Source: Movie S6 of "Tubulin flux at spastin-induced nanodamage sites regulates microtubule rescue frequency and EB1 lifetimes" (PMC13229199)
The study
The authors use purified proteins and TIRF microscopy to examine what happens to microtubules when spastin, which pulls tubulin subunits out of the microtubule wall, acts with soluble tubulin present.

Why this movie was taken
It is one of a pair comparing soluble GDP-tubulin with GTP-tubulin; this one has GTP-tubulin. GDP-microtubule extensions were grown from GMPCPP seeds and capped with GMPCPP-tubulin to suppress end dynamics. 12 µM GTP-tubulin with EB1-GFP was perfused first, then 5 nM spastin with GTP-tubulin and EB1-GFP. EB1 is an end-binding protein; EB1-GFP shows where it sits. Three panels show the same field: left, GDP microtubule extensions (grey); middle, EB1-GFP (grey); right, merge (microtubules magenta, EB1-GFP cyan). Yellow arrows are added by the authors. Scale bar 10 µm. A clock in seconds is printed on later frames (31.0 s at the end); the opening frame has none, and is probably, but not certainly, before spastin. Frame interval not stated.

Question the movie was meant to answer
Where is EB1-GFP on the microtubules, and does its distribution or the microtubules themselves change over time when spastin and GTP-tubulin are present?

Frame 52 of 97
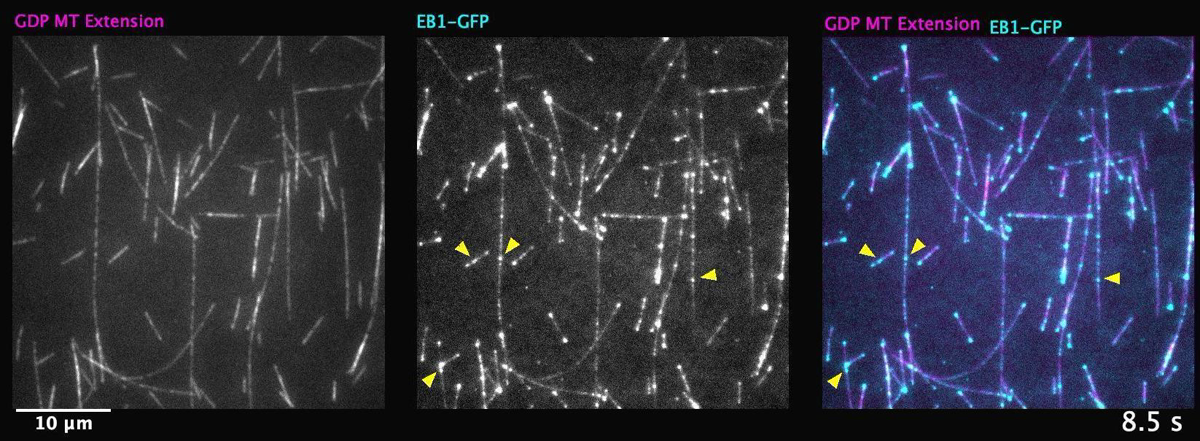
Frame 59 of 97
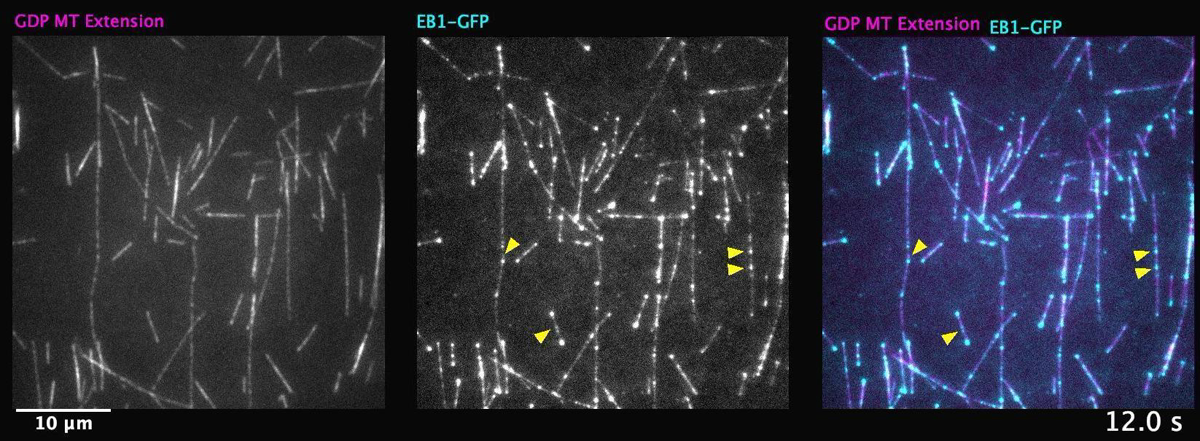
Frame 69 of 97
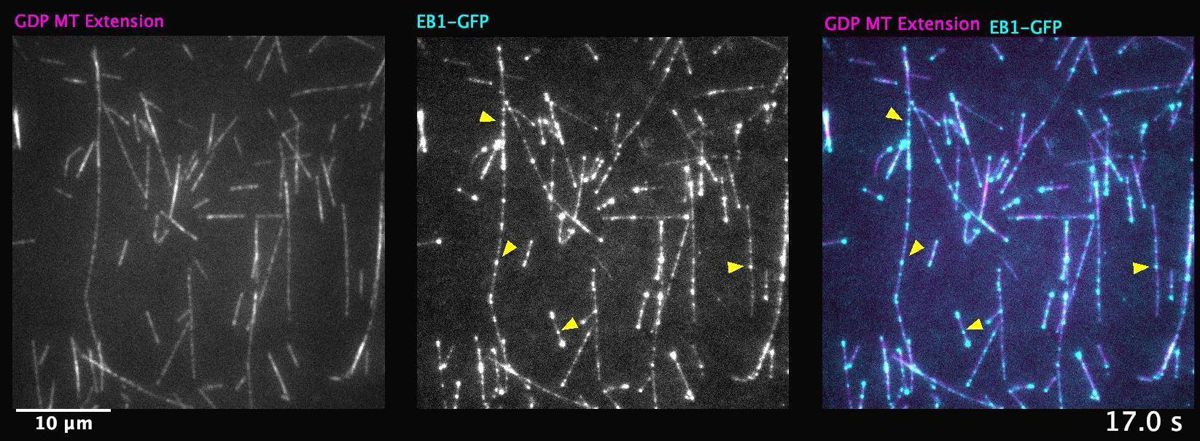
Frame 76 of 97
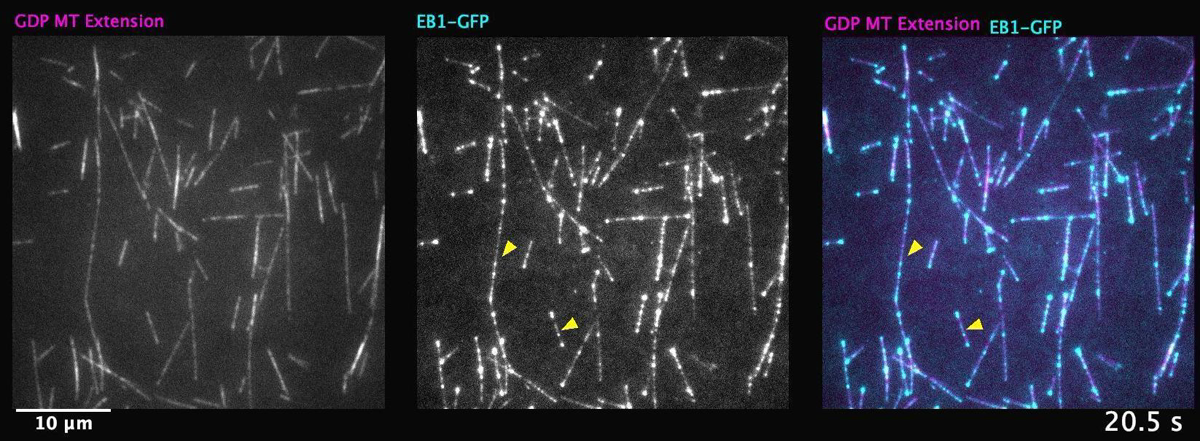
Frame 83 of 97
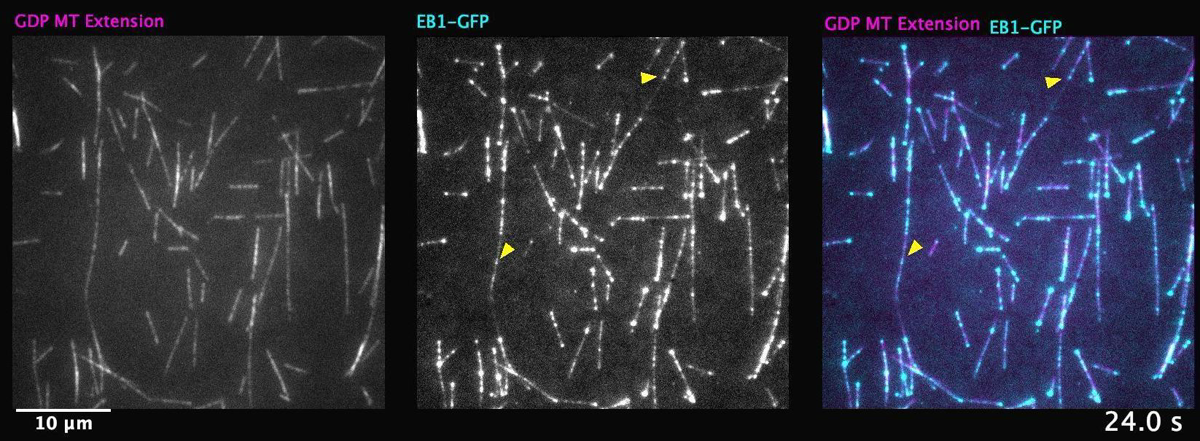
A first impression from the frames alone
Microtubules often break at bends that already carry EB1. Seen: EB1 marks the loop shoulder before it parts at 6.0-6.5 s, the right-hand bend before 7.0-7.5 s, the central kink before 15.5 s, and the first shaft's bend for about 20 s before it parts at 30.0-30.5 s. Inference: EB1 may mark damage in progress as well as successful repair, so a patch is not proof of rescue; bending strain could finish a cut that refilling cannot keep up with. Curvature itself might also attract EB1 or spastin. EB1 spots become common, so some coincidence is expected.

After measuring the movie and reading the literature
Microtubule breaks: EB1 beforehand not above chance
Microtubules attacked by spastin do kink and snap, and an EB1 spot lay close to the break shortly beforehand in 6 of 9 scored breaks, but 4.8 of 9 were expected by chance because EB1 spots are common, so this movie does not show that EB1 marks where a microtubule will break.

The decisive tests first. EB1 at breaks against random points on the same shafts was run and did not exceed chance. Blind scoring of all breaks and an experiment with bent against straight microtubules could not be run.

Spastin pulls tubulin from the microtubule wall; GTP-tubulin refills the holes and EB1 binds the refill. The first reader saw microtubules kink, carry EB1 at the kink and break, and proposed that EB1 can also mark damage in progress.

The four breaks are real, but only some fit. At the right-hand bend EB1 was moderate in frames 45-46 and saturated in 47-49, as the original wall thinned. The first shaft's bend held a patch for about 13 s, though its final cut fell between EB1 spots. At the central kink EB1 was inconsistent until a gap appeared. At the top-left loop EB1 at the break was below the shaft average, and did not rise at the gap.

Of five more breaks, three had strong EB1, two of these on straight stretches; two had little. In the bottom-left loop the arrowed EB1 spot survived as a kink while the cut fell elsewhere. Over nine breaks, the mean EB1 rank was 0.57 (P=0.21), and 6 of 9 had a bright EB1 pixel nearby against 4.8 expected. Coverage by bright EB1 rises from 23% to 62% of shaft length, so coincidence is easy. Against my reading, five of nine rank above 0.75 (post-hoc P about 0.05), so a subset may be linked.

Bending is also mixed: curvature is high at three of the reader's four breaks, but not at my five. EB1 and curvature were essentially uncorrelated on six shafts. In the GDP-tubulin movie one shaft bent and broke; the clear gap had no EB1 focus, although the bend had a one-frame EB1 maximum.

What is seen is that microtubules can break at or near EB1 spots, so a patch is not proof of rescue. The cause is untested: EB1 could mark refill, a fresh end or neither, and EB1 did not anticorrelate with the original label along shafts.

That repair sites may still become cuts is in the source: 'eventually, but not always'. Breakage at high curvature outrunning self-repair is in PMC13159159. In what I read, the source does not score EB1 or curvature at break points. Nine hand-picked breaks leave a weak link open, but give no positive finding beyond these papers.

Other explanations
(a) EB1 patches mark sites likelier to break: about 20%. For: five of nine breaks rank above 0.75, including H, L2, Clow. Against: three of nine low, C average; mean rank P=0.21; H may have been partly separated earlier.

(b) Curvature recruits EB1 or spastin in general: about 8%. For: the first shaft's bend patch; the one-frame S5 apex signal; tubulin incorporation rises with curvature without spastin (PMC13159159). Against: rho -0.15 to 0.11 on six shafts.

(c) Bending strain finishes damaged microtubules, with or without EB1 (compatible with the best explanation): about 40%. For: 3 of the reader's 4 breaks have curvature rank 0.86-0.97. Against: those four were picked as bends; in my five others ranks are 0.14-0.51, overall mean 0.52. A hinge may also be the result of a nearly complete cut.

(d) Image artefact: about 5%. MT-EB1 shift was measured (about 1 px) and corrected. Acquisition at 2 Hz with simultaneous channels is stated for the sister assay. Both channels dim at the first shaft's bend at f81-83, probably leaving the focal plane. Crossing microtubules, saturation at 255 and overlaid arrows add noise.

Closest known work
Nearest opened: PMC13229199 (source): same assay; severing through GTP-tubulin repair intermediates, EB1 at repair sites. Left over: scoring EB1 and curvature at breaks, which here gave no significant excess.

PMC13159159 (opened by keyword passages): bent or kinesin-buckled microtubules; incorporation rises with curvature, breaks typically coincide with high curvature, damage exceeds self-repair. Same idea of bending outrunning repair; no spastin, and tubulin rather than EB1 in the passages read.

PMC6742484 (opened by keyword passages): EB1 prefers disrupted lattice regardless of nucleotide; no severing or breakage in the passages read. The source's GDP control argues otherwise for spastin damage.

PMC6510489 (Vemu 2018): not available; known only through the source's citations.

PMC7280784, PMC13345139: search openings only; CLASP and lattice repair, excess damage causing breakage.

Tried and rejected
EB1 excess at breaks before the gap, at 2, 3 and 4 px: 5, 6, 6 of 9 against 4.1, 4.8, 5.5 expected; mean-rank P 0.19, 0.21, 0.31. Signed-rank test of window ranks P=0.73. Curvature attracting EB1: rho about 0. EB1 anticorrelated with MT label along shafts, as refill would predict: not found, rho 0.06 to 0.26 positive, which counts against a simple refill reading. EB1 brightening at every gap: seen at 2 of 3 measured. Positive control: visible post-gap spots rank 0.89-1.0, though that used a fixed 7x7 box, not the traced path.

Limits: nine breaks found, placed and timed by eye, not blind; the first shaft's curvature peak is uncertain before f53; one C and one TM position lay 2.0 and 4.7 px off the path; in S5 some row-wise positions jumped to neighbouring microtubules.

